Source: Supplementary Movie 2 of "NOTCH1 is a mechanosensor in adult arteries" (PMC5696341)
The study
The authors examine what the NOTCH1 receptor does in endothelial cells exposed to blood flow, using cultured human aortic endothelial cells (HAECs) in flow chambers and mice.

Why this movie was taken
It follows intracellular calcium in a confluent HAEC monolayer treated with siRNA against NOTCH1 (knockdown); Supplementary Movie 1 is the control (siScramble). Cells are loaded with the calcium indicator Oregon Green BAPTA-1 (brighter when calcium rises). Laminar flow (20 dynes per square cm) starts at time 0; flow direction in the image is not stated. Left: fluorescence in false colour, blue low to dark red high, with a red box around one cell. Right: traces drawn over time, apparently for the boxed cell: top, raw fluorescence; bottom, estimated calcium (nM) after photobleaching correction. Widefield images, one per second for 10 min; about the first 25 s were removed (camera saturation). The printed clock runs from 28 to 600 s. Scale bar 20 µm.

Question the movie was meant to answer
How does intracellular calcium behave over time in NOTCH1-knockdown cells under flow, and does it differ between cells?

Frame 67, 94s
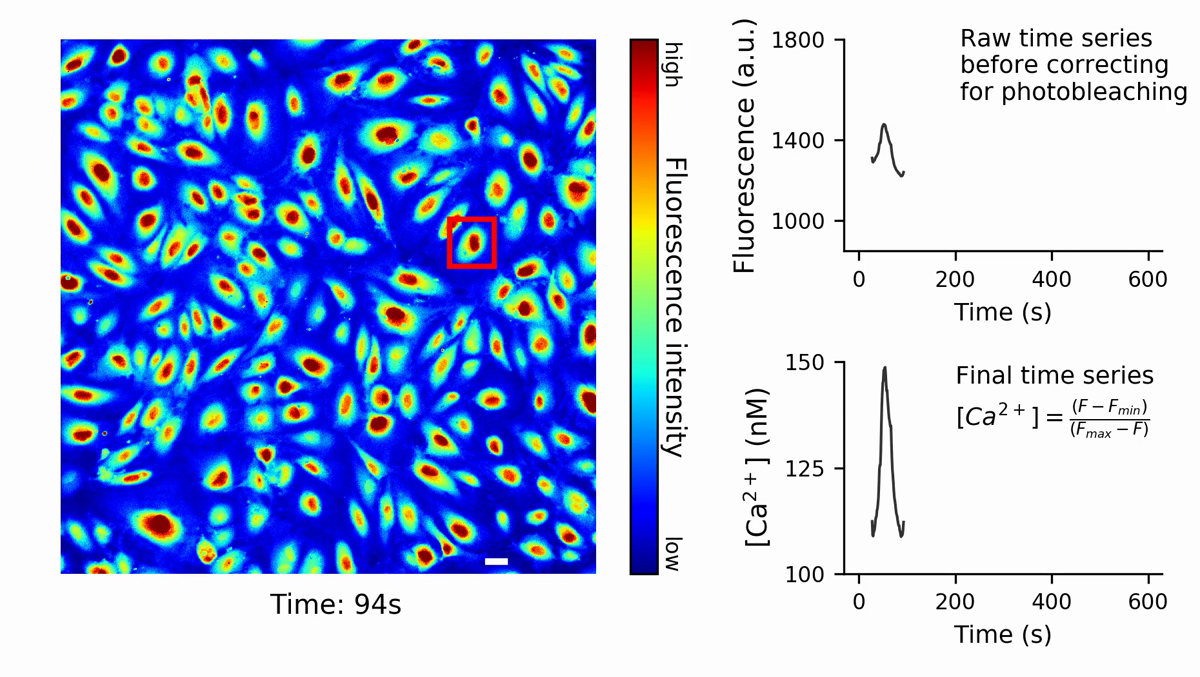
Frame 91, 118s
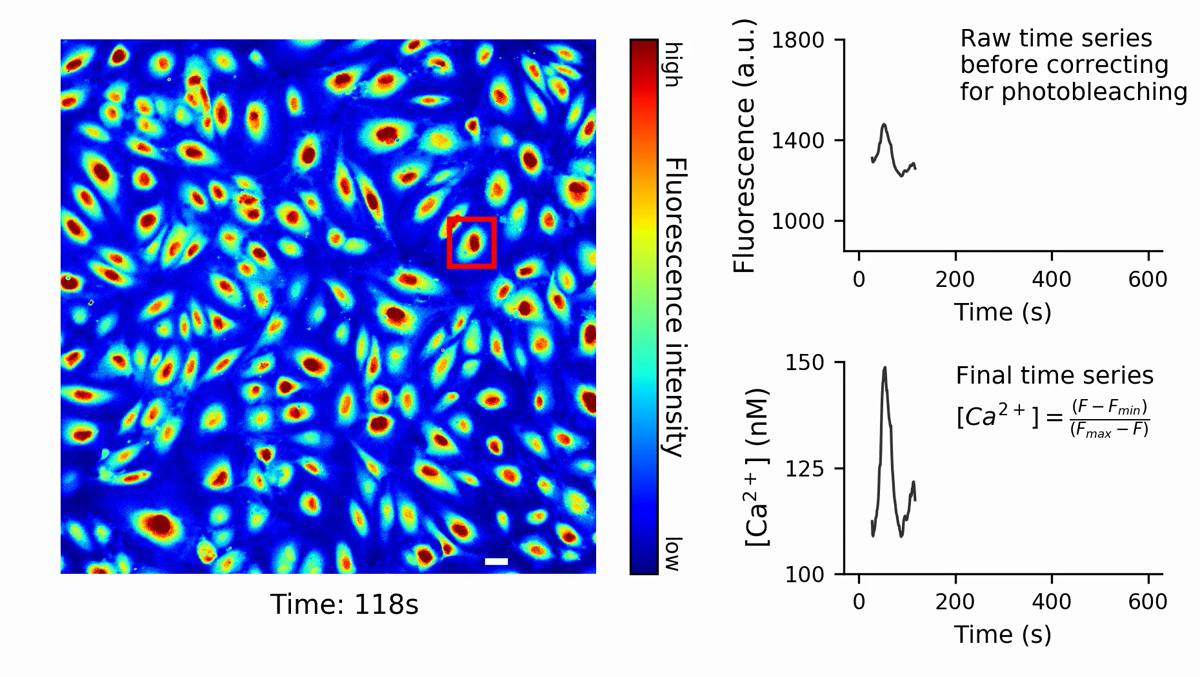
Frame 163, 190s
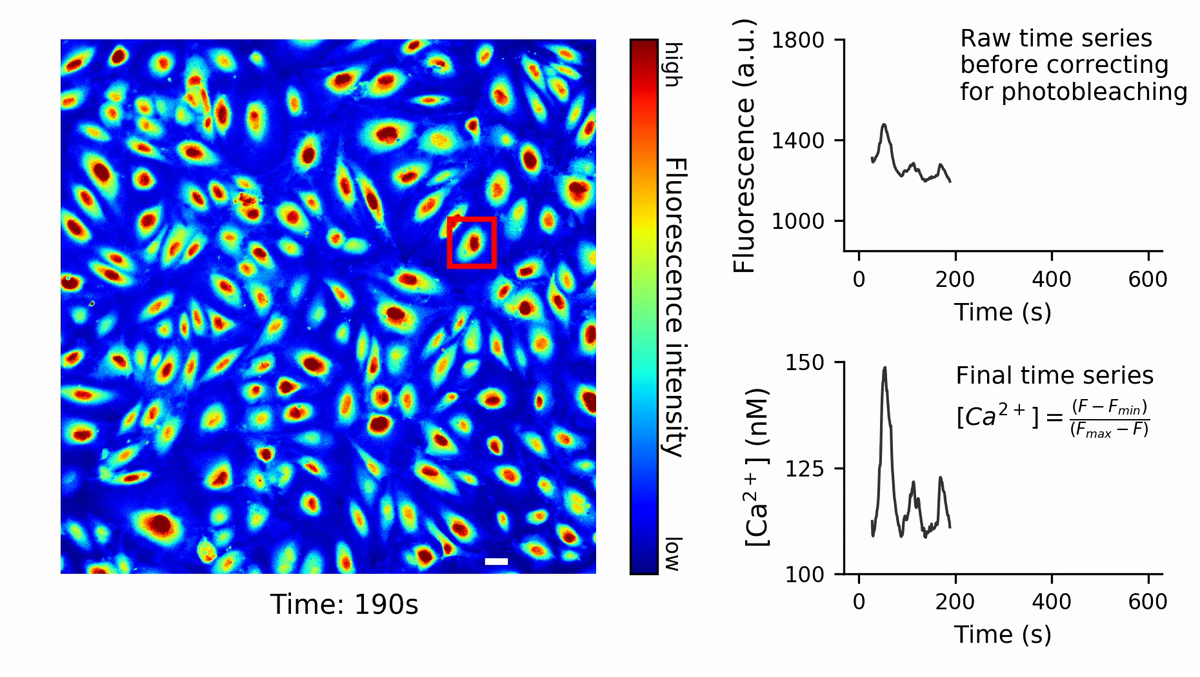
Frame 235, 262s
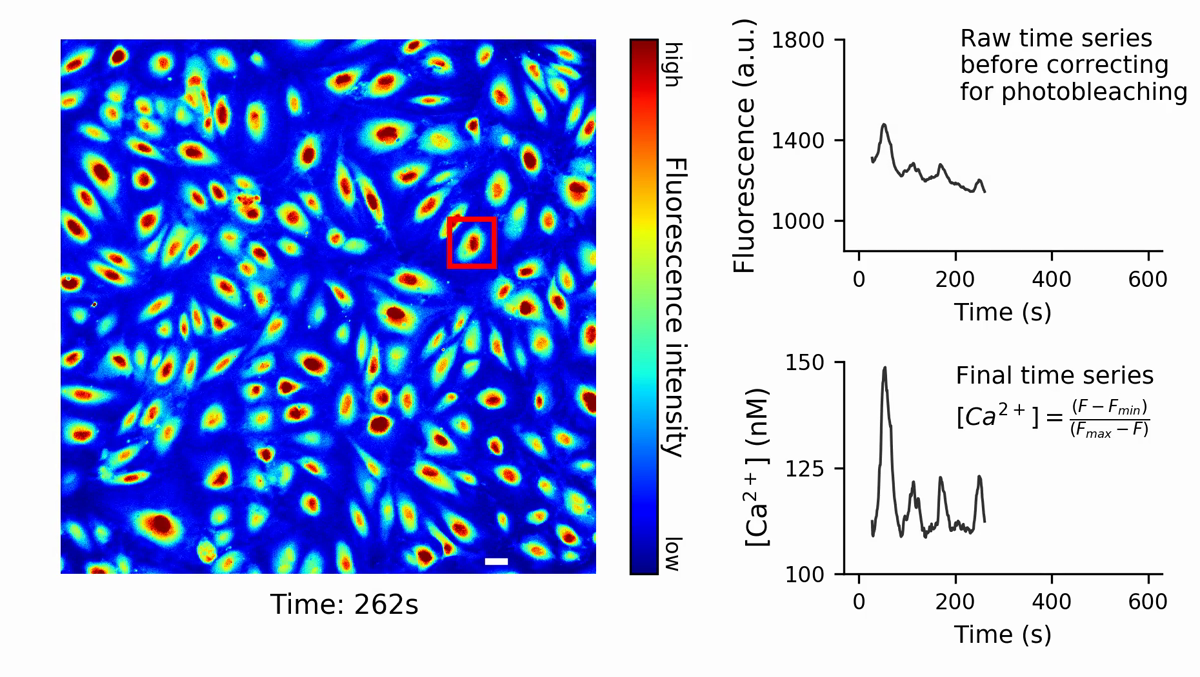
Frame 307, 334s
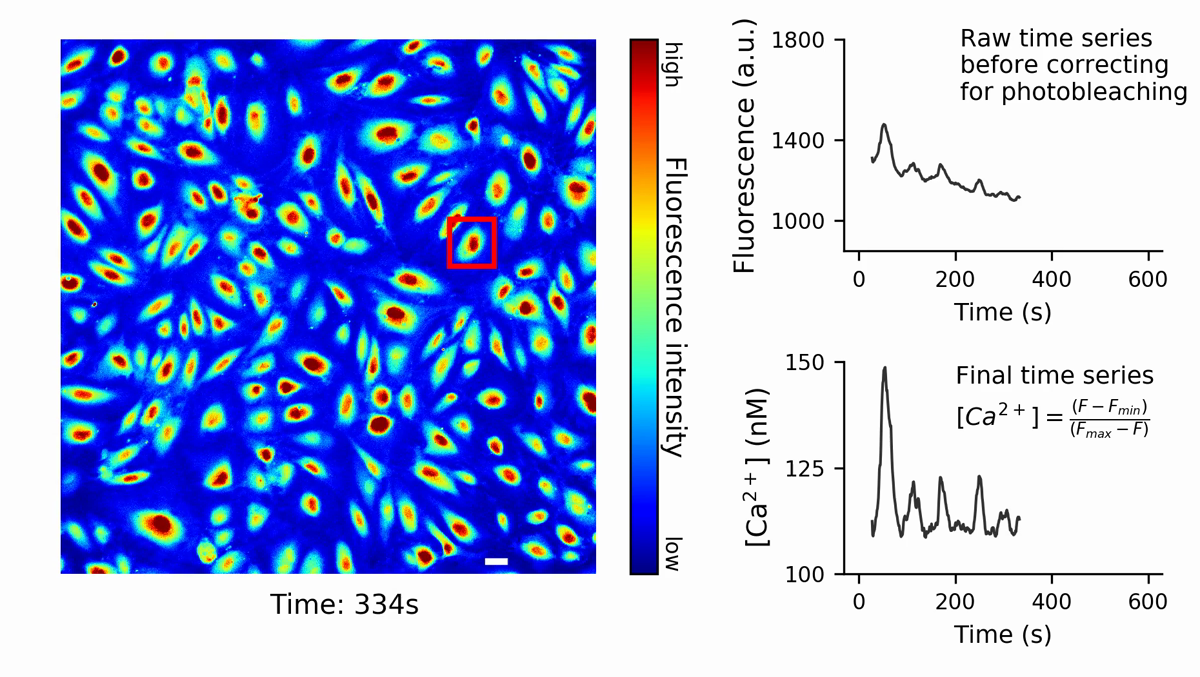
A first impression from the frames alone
One site breaks up into bright granules and ragged projections that keep rearranging under flow. Seen: early on this spot holds smooth, oval signals like its neighbours. By about 93 to 126 s it has become a cluster of bright grains. Through 334 to 406 s it shows irregular lobes and short projections whose outline differs between sampled frames, and by about 470 s it is more compact again. Surrounding cells keep smooth outlines. The notes do not mention it. Established: dying endothelial cells bleb and fragment, and esterified dyes can collect in vesicles. Inference: a NOTCH1-depleted cell may be blebbing, retracting or being extruded within minutes of shear. A loosely attached cell or fragment on top of the sheet, moved by flow, is an equally serious alternative. If it is a dying cell, the lack of an obvious ring of responding neighbours is notable, because damaged cells usually release ATP.

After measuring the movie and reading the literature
One cell-like body keeps changing shape
In one spot of a sheet of artery-lining cells, a bright body keeps pushing out and withdrawing knobs for about ten minutes, most likely ordinary cell blebbing; a control cell does something milder, so neither losing NOTCH1 nor starting flow is shown to cause it.

The cause of this event cannot be tested here: there is no death marker, nuclear image, membrane dye or pre-flow frame, and it is one site in one knockdown field. Two checks also came out against my first reading. A control cell, 1 of 104, shows milder projections at its margin. And margin events at the site do not generally rise fast and fall slowly: only 4 of 12 do.

What is seen is real. A granular body about 20 µm across, between two oval cells, keeps changing shape. Comparing texture 20 s apart, 144 detected cell positions have a median correlation of 0.996, while this site drops to 0.69 between 278 and 478 s; no position outside its overlap is as low after 116 s. It has 12 margin events, against at most 3 in 128 other knockdown positions and at most 6, weaker ones, in 104 control positions. Drift and repeated frames are excluded.

The first reader's timing was off. Grains are already present and moving at 28-50 s, partly hidden by saturated colour. Activity grows after about 120 s, but nothing shows that flow began it. 'Breaks up' is too strong: no fragment is seen to leave, and light in the surrounding box, shared with neighbours, is kept.

The clearest single event is a knob on a thin stalk: out about 5.5 µm in 10 s, then drawn back over roughly 25-45 s and swung upward. Events occur on both sides, 5 left then 7 right, while the bright mass stays within about 8 px. Active blebbing by a small cell is my leading reading, about 45%. Endothelial blebs are known, expanding in about 30 s and retracting in about 2 min (PMC7339229). A small motile cell or vesicle (25%), or a tethered object moved by flow (18%), remain serious: the left-then-right order suits either, and flow direction is unknown.

Neighbours show no excess calcium response: 2 of 8 within 60 µm after 115 s, at 0.082 events per minute against 0.13-0.20 farther away, with a working onset control. Eight cells cannot rule out a weak one.

The paper does not describe such cells in the text searched or the figures opened. Its spike map, matched by eye, gives this spot little spike area. What remains is one undescribed instance of familiar behaviour, with a milder control relative. Counting such sites in all replicates, static and flowing, with the nuclear channel would settle it.

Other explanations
1. Separate small motile cell or vesicle crawling on the sheet, about 25%. For: a compact 5-8 µm bright body appears left first, then right, then up; early events mostly left, all 7 right-hand events from 245 s on. Against: stays within about 25 µm for 10 min; cultured endothelial sheet.
2. Loosely tethered cell or fragment moved passively by flow, about 18%. For: the left-then-right order could be a tumble; flow direction is unknown. Against: the right knob is withdrawn under steady flow and excursions are opposed. One free particle creeps x 84 to 95 over 10 min, too little to give flow direction.
3. Granules moving inside an ordinary cell, about 10%. Against: knob projects past the cell edge.
4. Image artefact, about 2%.
NOTCH1 loss as cause: a milder control case (1 of 104) weakens it; one site cannot test it. Flow onset as cause: activity predates the claimed start.
Missing ring of calcium responses: rerun with a working positive control (8 of 8 near cells respond at onset, uncorrected). From 115 to 480 s, 2 of 8 cells within 12-60 µm have events, 0.082/min, against 0.13-0.20/min farther out. No enrichment seen, but 8 cells cannot exclude a weak one. This mildly speaks against damage with strong ATP release, not against blebbing.

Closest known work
Nearest: PMC7339229 (opened, passages). Human endothelial cells bleb, about 30 s out and 2 min back, after microtubule drugs. Same: endothelial blebs. Differs: drug-induced in about 94.5% of cells, no flow or NOTCH1. What is left as new is only one undescribed instance in a calcium movie under flow.
PMC4632591 (opened): general cycle 10-30 s and 1-2 min; our 12-event test did not reproduce that asymmetry.
PMC6414319 (opened): dynamic and apoptotic blebs form in 8 and 7 s; apoptotic retract slowly; stem cells.
PMC4490561 (opened): beaded protrusions of apoptotic monocytes that shed beads; no shedding seen here.
PMC11906356 and PMC12540046 (opened): motile blebbing vesicles averaging 10 µm; nucleus cannot be judged here.
PMC7603353 (abstract only): flow-dependent endothelial blebbing with excess Marcksl1.
PMC5696341: source, opened.

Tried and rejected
- Drift or repeated frames: excluded.
- My earlier claim that no control cell does anything similar: withdrawn; the margin test found cell (475,142). A second control cell (376,142) has 3 events, the largest at 36 s only; not followed up.
- My earlier claim of a general fast-out, slow-back rhythm: withdrawn, 4 of 12.
- First calcium counter: missed onset responses, so replaced (then 38).
- Two-margin check (11 and 9 peaks): one comparator was nearly dark; replaced by the 128- and 104-position count.
- Sharp break-up at 93 s: no step. Lysis: box signal kept, mixed with neighbours.

